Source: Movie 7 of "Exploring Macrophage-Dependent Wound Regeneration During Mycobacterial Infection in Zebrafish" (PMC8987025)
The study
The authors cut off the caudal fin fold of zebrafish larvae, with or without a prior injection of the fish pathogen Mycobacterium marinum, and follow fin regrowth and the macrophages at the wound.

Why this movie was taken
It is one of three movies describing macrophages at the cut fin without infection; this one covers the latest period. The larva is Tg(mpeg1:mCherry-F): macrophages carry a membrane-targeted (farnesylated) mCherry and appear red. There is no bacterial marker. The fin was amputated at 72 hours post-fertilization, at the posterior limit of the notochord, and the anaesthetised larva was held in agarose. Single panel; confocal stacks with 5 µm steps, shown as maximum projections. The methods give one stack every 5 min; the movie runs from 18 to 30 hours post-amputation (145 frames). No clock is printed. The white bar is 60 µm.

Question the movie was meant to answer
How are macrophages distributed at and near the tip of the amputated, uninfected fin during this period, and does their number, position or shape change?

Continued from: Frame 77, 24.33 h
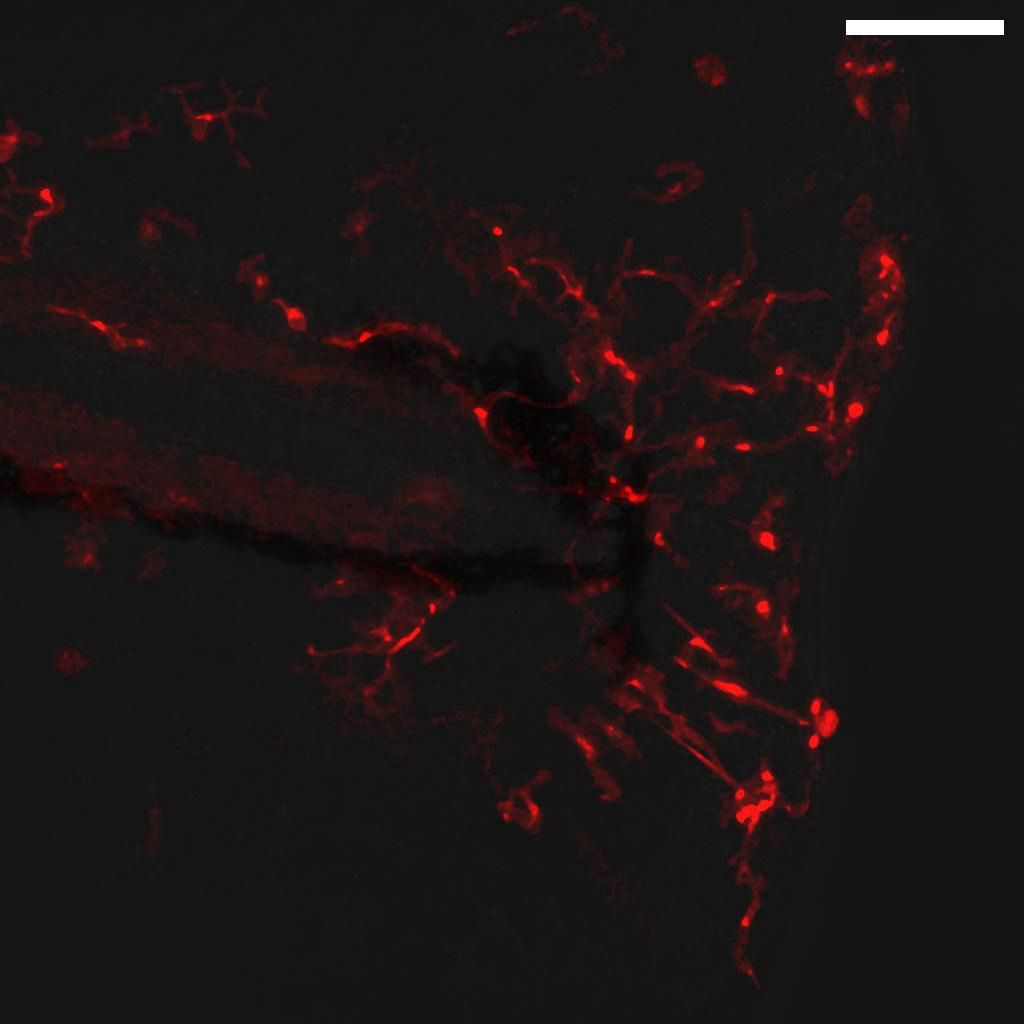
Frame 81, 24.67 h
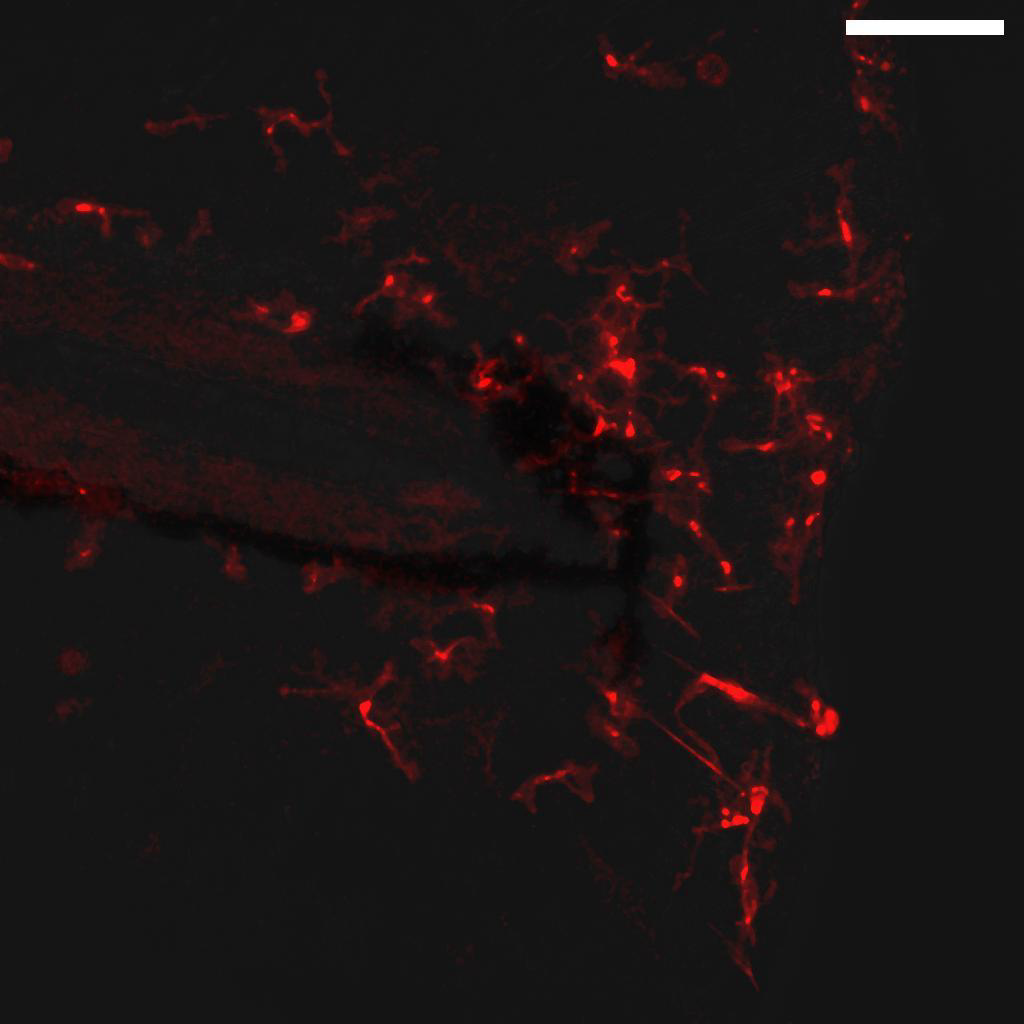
The macrophages keep trading inner and edge positions, and the dorsal mesh reforms rather than growing outward. Its long processes retract into a looped network beside the dorsal pigment by 24.67 h, while the link to the dorsal string shifts dorsally and then fragments. At the margin, a bright body slides nearly 30 µm ventrally and slightly inward, mostly after 24.50 h, and the dorsal corner cells stretch out. In the central fold, one macrophage apparently runs about 40 µm headward toward the tip pigment and another about 20 µm, so some cells are leaving the distal zone while the bright ventral edge cell stays.

The arc around the dark mass closes into a ring again by 24.50 h. The cell then opens and condenses beside the mass, which remains, so prolonged probing still fits best.

The line nearly parallel to the upper track outlasts its spindle body, and the straight line within the tip pigment stands out again; both may be guides coated with membrane.

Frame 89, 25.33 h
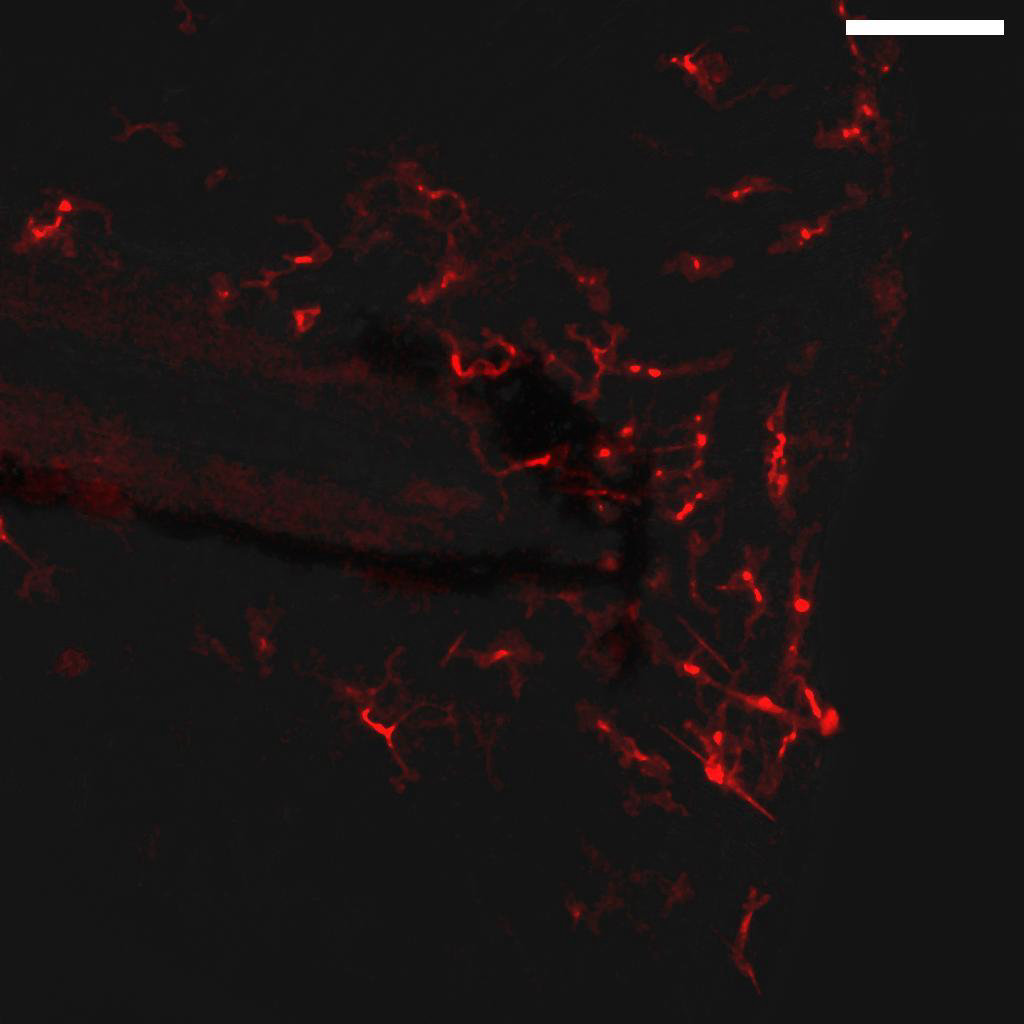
The macrophages shift inward from part of the dorsal margin, so the edge is no longer occupied throughout: the share of the dorsal edge band filled by label falls from about 10% at 24.0 h to 2–3% at 25.0 h, and cells remain mainly at the dorsal corner and ventrally. In place of the upper string, separate spindles lie within the dorsal fold. Lower string cells line up by 25.25 h in a row parallel to the margin but about 25 µm inside it.

Near the central margin, a large rounded body appears by 24.75 h where a thin strand lay five minutes before. Either the rounded cell about 35 µm dorsal to it ran there, faster than any other cell here, or the strand's own cell condensed. It holds until 25.08 h, then moves another 10–15 µm, rejoining a strand to the bright ventral edge cell.

The distal ventral cluster draws about 20 µm headward onto the lower fixed track, leaving a gap before the far ventral strand; faint branched cells then appear in the fold, perhaps departed from it.

The mesh beside the dorsal pigment thins after 25.08 h, and one macrophage extends a long process past the notochord-facing pigment edge. Far dorsally, another reaches and overlaps a stationary ring-like body, possibly clearing a rounded cell, though simple contact is equally possible.

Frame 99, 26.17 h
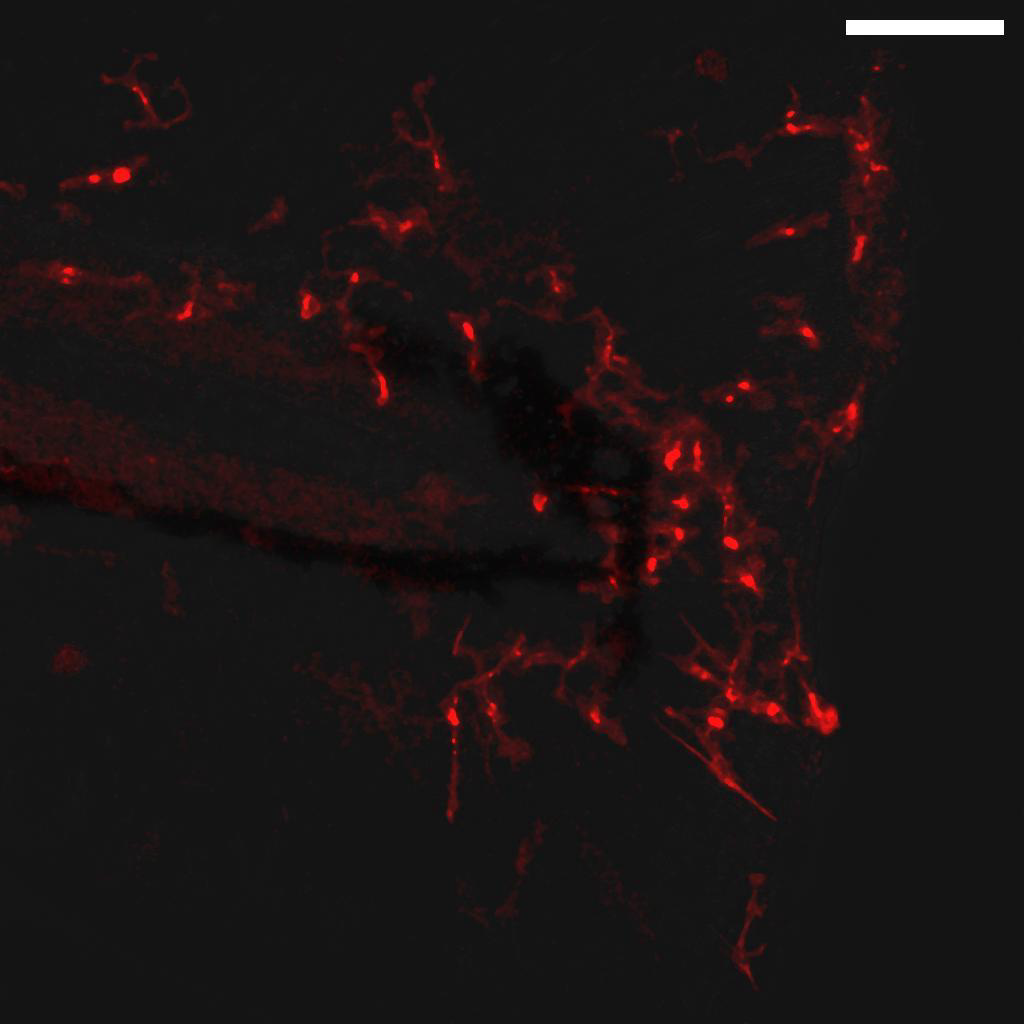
The macrophages partly repopulate the thinned dorsal margin, so its earlier loss is at least partly a temporary redistribution. The row lying about 25 µm inside breaks up by 25.75 h, and some of its cells apparently move tailward and dorsally to the edge; by 26.17 h, cells again extend below the dorsal corner, though label fills only about 6% of the edge band, against 10–12% early on. The macrophage overlapping the far-dorsal ring also moves away, covering roughly 45 µm to join the corner, mostly after 25.75 h. The ring remains, making simple contact likelier than the clearance I suggested.

Just beyond the notochord tip, compact bright bodies with broad, faint sheets multiply from 25.92 h. They may be crowded, partly retracted macrophages, but one cell could contribute several. Within the pigment, another curls around a dark mass at 26.00 h and opens by 26.17 h, again suggesting probing.

Ventral-fold macrophages form a mesh, one extending a process about 40 µm ventrally by 26.00 h. The far ventral cell stretches along the margin and shortens again without leaving. As bodies shift off the lower track, its straight lines persist, supporting a fixed guide.

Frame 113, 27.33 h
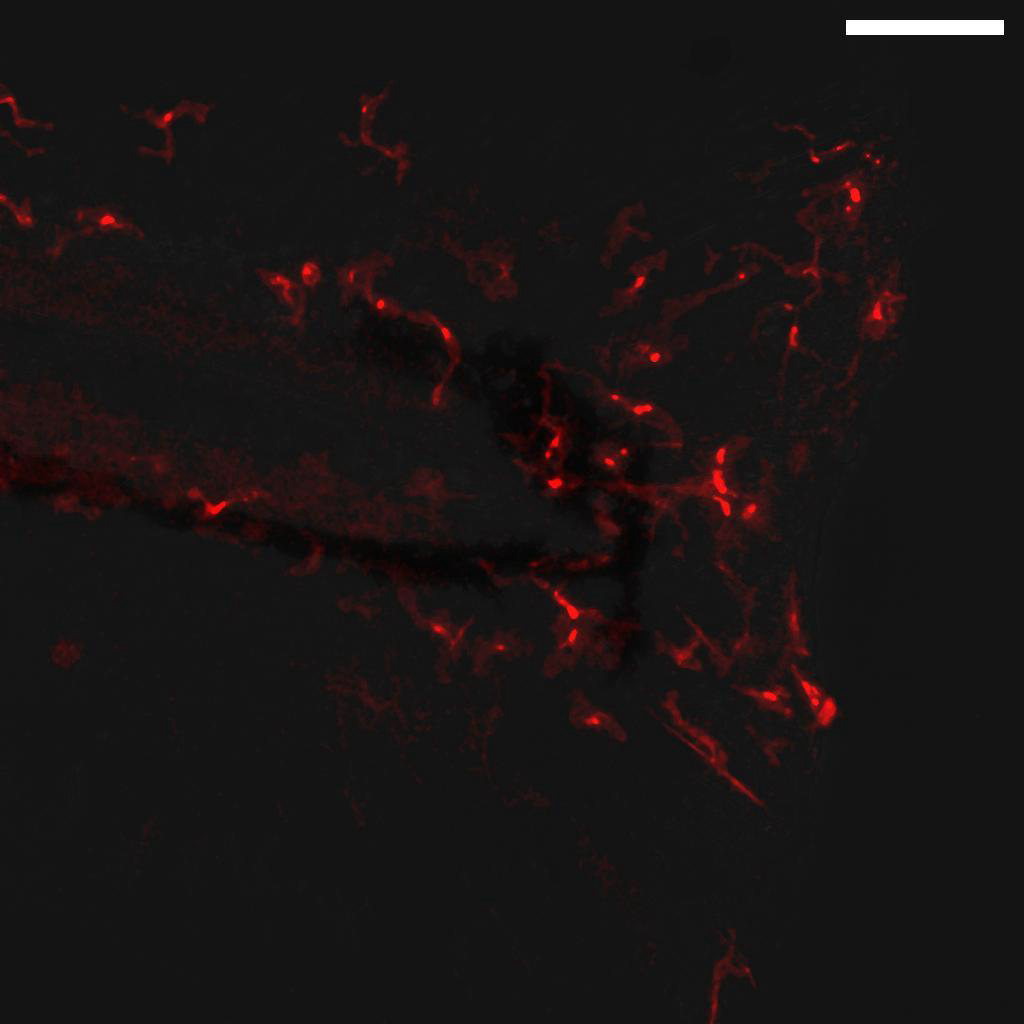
The macrophages break up the crowd beyond the notochord tip and spread out. It stays dense until 26.92 h, then thins as more cells appear in the tip pigment. Several remaining bright spots now sit on one Y-shaped branched form, supporting the idea that one cell can contribute several. Its straight stem continues the fixed line inside the pigment, as if one guide spans both.

One macrophage apparently runs headward along the ventral pigment stripe and onto its notochord side, covering about 120 µm from 26.75 h (roughly 3–4 µm/min). Traffic toward the trunk thus occurs as well as the earlier arrivals.

At the margin, the central cell travels about 40 µm dorsally, mostly after 26.58 h, while the dorsal string loosens into separate branched cells. The ventral-fold mesh retracts, and the far ventral cell slides to the border of the view. The bright ventral edge cell and the lower track persist. The upper track loses its line by 26.33 h, once its cells have left, and is drawn again only while a macrophage stretches along the same path at 27.17–27.25 h; its label was therefore mainly cell membrane, laid along a guide that is otherwise invisible here.

The far-dorsal ring fades without visible macrophage contact, so it may not have been a macrophage target.

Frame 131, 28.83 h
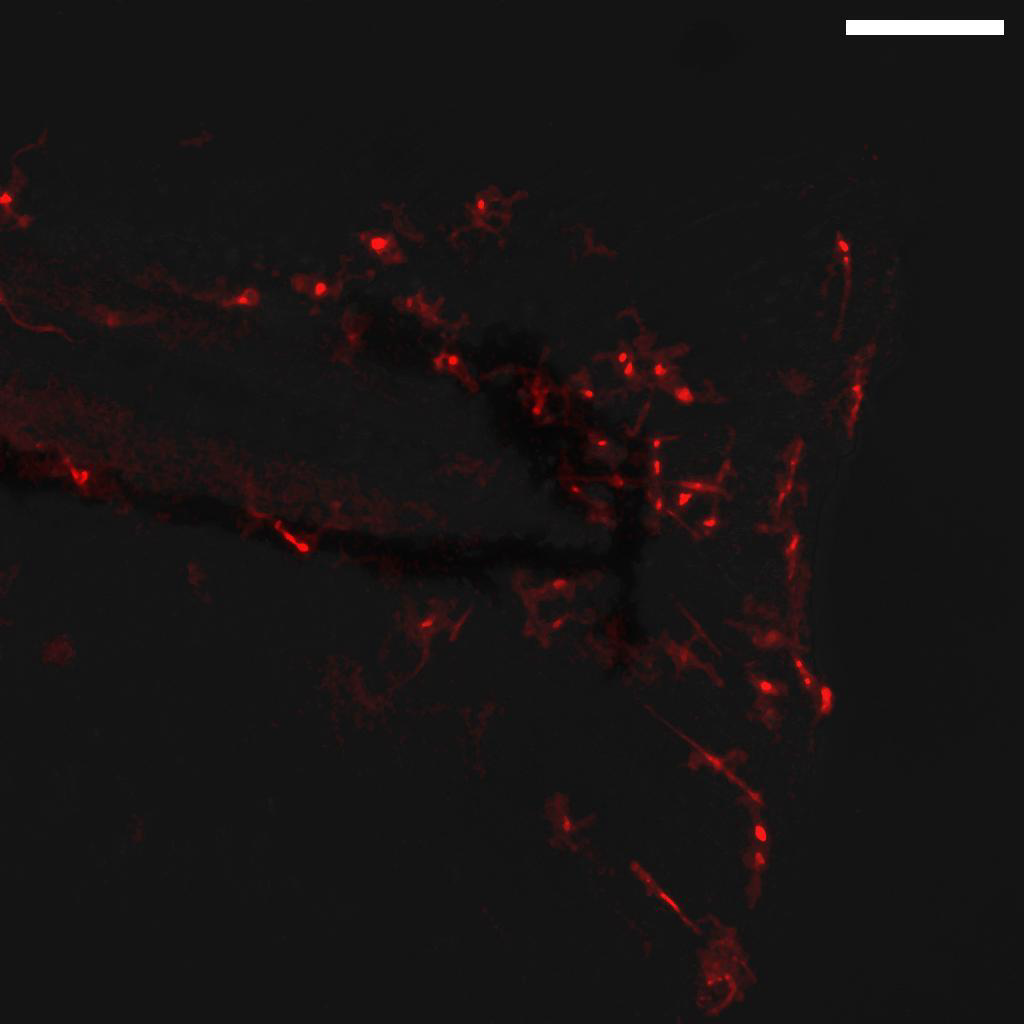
The macrophages separate into two main groups: one crowded around the notochord-tip pigment, the other drawn thin along the wound edge, with the dorsal fold between them largely emptied. Branched far-dorsal cells give way to a cluster along the dorsal pigment from 28.08 h. The dorsal corner mesh shrinks to a spindle, and by 28.58–28.83 h elongated cells trace the margin in a nearly continuous chain down to the bright ventral edge cell. This favours the edge as a guide, although the corner no longer holds its cluster.

Ventrally, cells spread beyond the lower track. One apparently heads ventrally from 28.33 h and becomes a spindle roughly parallel to it by 28.83 h, perhaps along actinotrichia, while rounded bodies line the margin nearby. The far ventral cell spreads into a loop.

Traffic across the pigment continues: a macrophage moves from the ventral stripe to the notochord side by 28.08 h, and one there apparently runs about 95 µm headward after 28.33 h (roughly 3 µm/min), again suggesting export. The straight line spanning the tip pigment stays fixed as bodies change along it.

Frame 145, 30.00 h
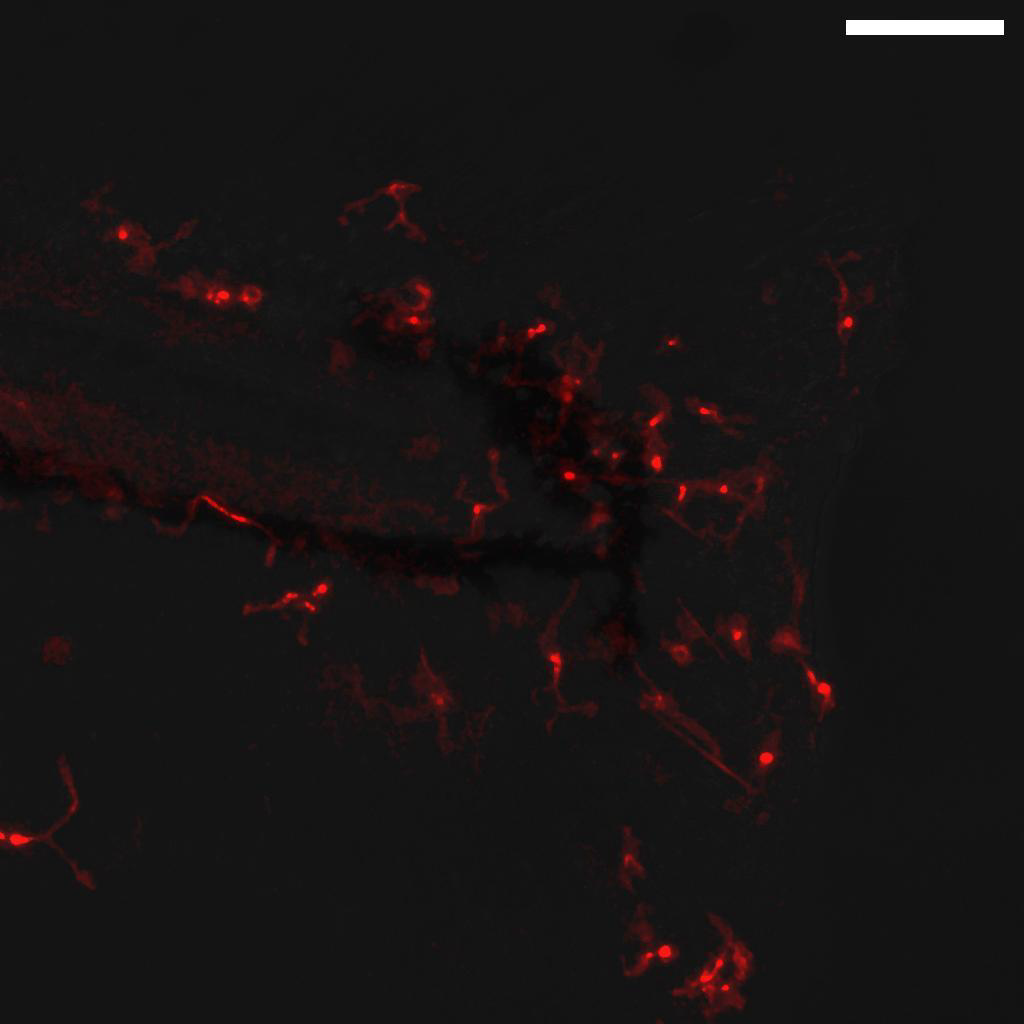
The macrophages abandon their chain along the wound edge: some move ventrally along the margin, while others stay abundant around the notochord-tip pigment. The central chain collapses between 29.00 and 29.25 h as bodies crowd the bright edge cell. From 29.33 h elongated cells leave this group and run about 70 µm ventrally along the margin in 25 minutes (roughly 3 µm/min), joining a far ventral cluster that has gathered since 28.92 h. The edge thus still guides cells as they leave the central wound. A few rounded cells stay near the edge cell; by 30.00 h one dorsal corner cell, a faint central strand and the lower track remain.

Traffic across the ventral stripe still runs both ways: one macrophage enters the ventral fold by 29.42 h, while another slides headward along the stripe and reaches its notochord side by 30.00 h. Two cells on the dorsal pigment apparently meet at 29.25 h and part by 29.42 h, showing that two-lobed bodies need not be dividing.

Over 12 h, label in the dorsal edge band has dropped from about 12% to 1% of its area, while bright bodies in the whole field fall only from about 69 to 60; these include lobes, so they are not cell counts. The survivors shift toward the notochord tip and the far ventral margin rather than mostly vanishing. The fin has not grown: its margin has drawn in by roughly 6–10 µm.

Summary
Macrophages patrol the amputated fin fold by extending, retracting and crawling, typically at 2–4 µm/min. They exchange between the trunk, notochord-tip pigment, fold and wound edge, so local groups turn over quickly. At 18.00 h they densely line the dorsal margin and occupy a ventral cluster. Cells leave and arrive from 18.5 h, and strands along the central margin form and break repeatedly (strong at 19.6–19.8, 21.0–22.2 and 28.7–29.1 h). Macrophages cross the ventral pigment stripe in both directions (22.50 and 23.33 h), but one that crossed inward returned by 24.00 h, so crossing is not always trunk exchange. The dorsal margin thins at 25.0–25.3 h, partly refills by 26.17 h, and joins a thin chain at 28.83 h that collapses by 29.25 h. Some cells then run ventrally along the edge to a far ventral cluster. At 30.00 h few cells remain dorsally, while the notochord tip stays populated. Straight lines at nearly fixed positions guide many cells, probably along actinotrichia. The margin does not advance; it draws in about 6–10 µm.

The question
The movie answers most of this for one larva. Position changes clearly: the dorsal edge band is about 12% filled by label at 18.00 h, 10% at 24.0 h, 2–3% at 25.0 h, 6% at 26.0–27.0 h and 1% at 30.00 h, with cells remaining at the notochord tip and far ventral margin. These values are adjusted for the falling brightness. In the 5–17 h movie, another larva, the share of bright bodies near the cut edge rises from about 0.3 to 0.6, so loss of the line belongs to the later recording here. Shape varies throughout between rounded, branched and spindle forms, without a clear lasting trend. Number changes less than position: bright bodies fall from about 69 to 60 and adjusted label area from 3.8% to 3.0%. A modest loss is possible, but lobes, overlap, pigment and dimming prevent a true count. Dispersal without clearance fits other work, where macrophages stay in the fin until regrowth is complete (PMC5596562). One larva cannot show whether this pattern is typical or what regeneration stage causes it.

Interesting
1. Macrophages repeatedly align on fixed straight lines (19.67, 22.17 and 24.67 h). The central line and the two main ventral tracks run nearly parallel to the fold's fine striations, which favours actinotrichia; nerves are not excluded. The upper track loses its line by 26.33 h when its cells leave, and reappears only under a cell at 27.17–27.25 h, so its label was mainly macrophage membrane. The lower one persists. Co-imaging collagen and a neuronal reporter, then disrupting each structure, would distinguish them.

2. One bright body stays at the ventral edge for 12 h, within roughly 10 µm, while its neighbours leave. It could be a debris-laden or tethered macrophage, a cluster, or a dying cell. Persistence of the site is clear; persistence of one cell is only moderately supported. Photoconversion with lysosome, debris and death markers would test this.

3. Macrophages repeatedly ring dark masses in the tip pigment and then open again (19.33–19.83, 24.00–24.50 and 26.00 h), leaving them apparently intact. This favours melanophore probing over engulfment, with moderate confidence. Dual membrane labelling at high axial resolution, and repeating the imaging in melanophore-deficient larvae, would test contact and whether pigment cells retain macrophages.

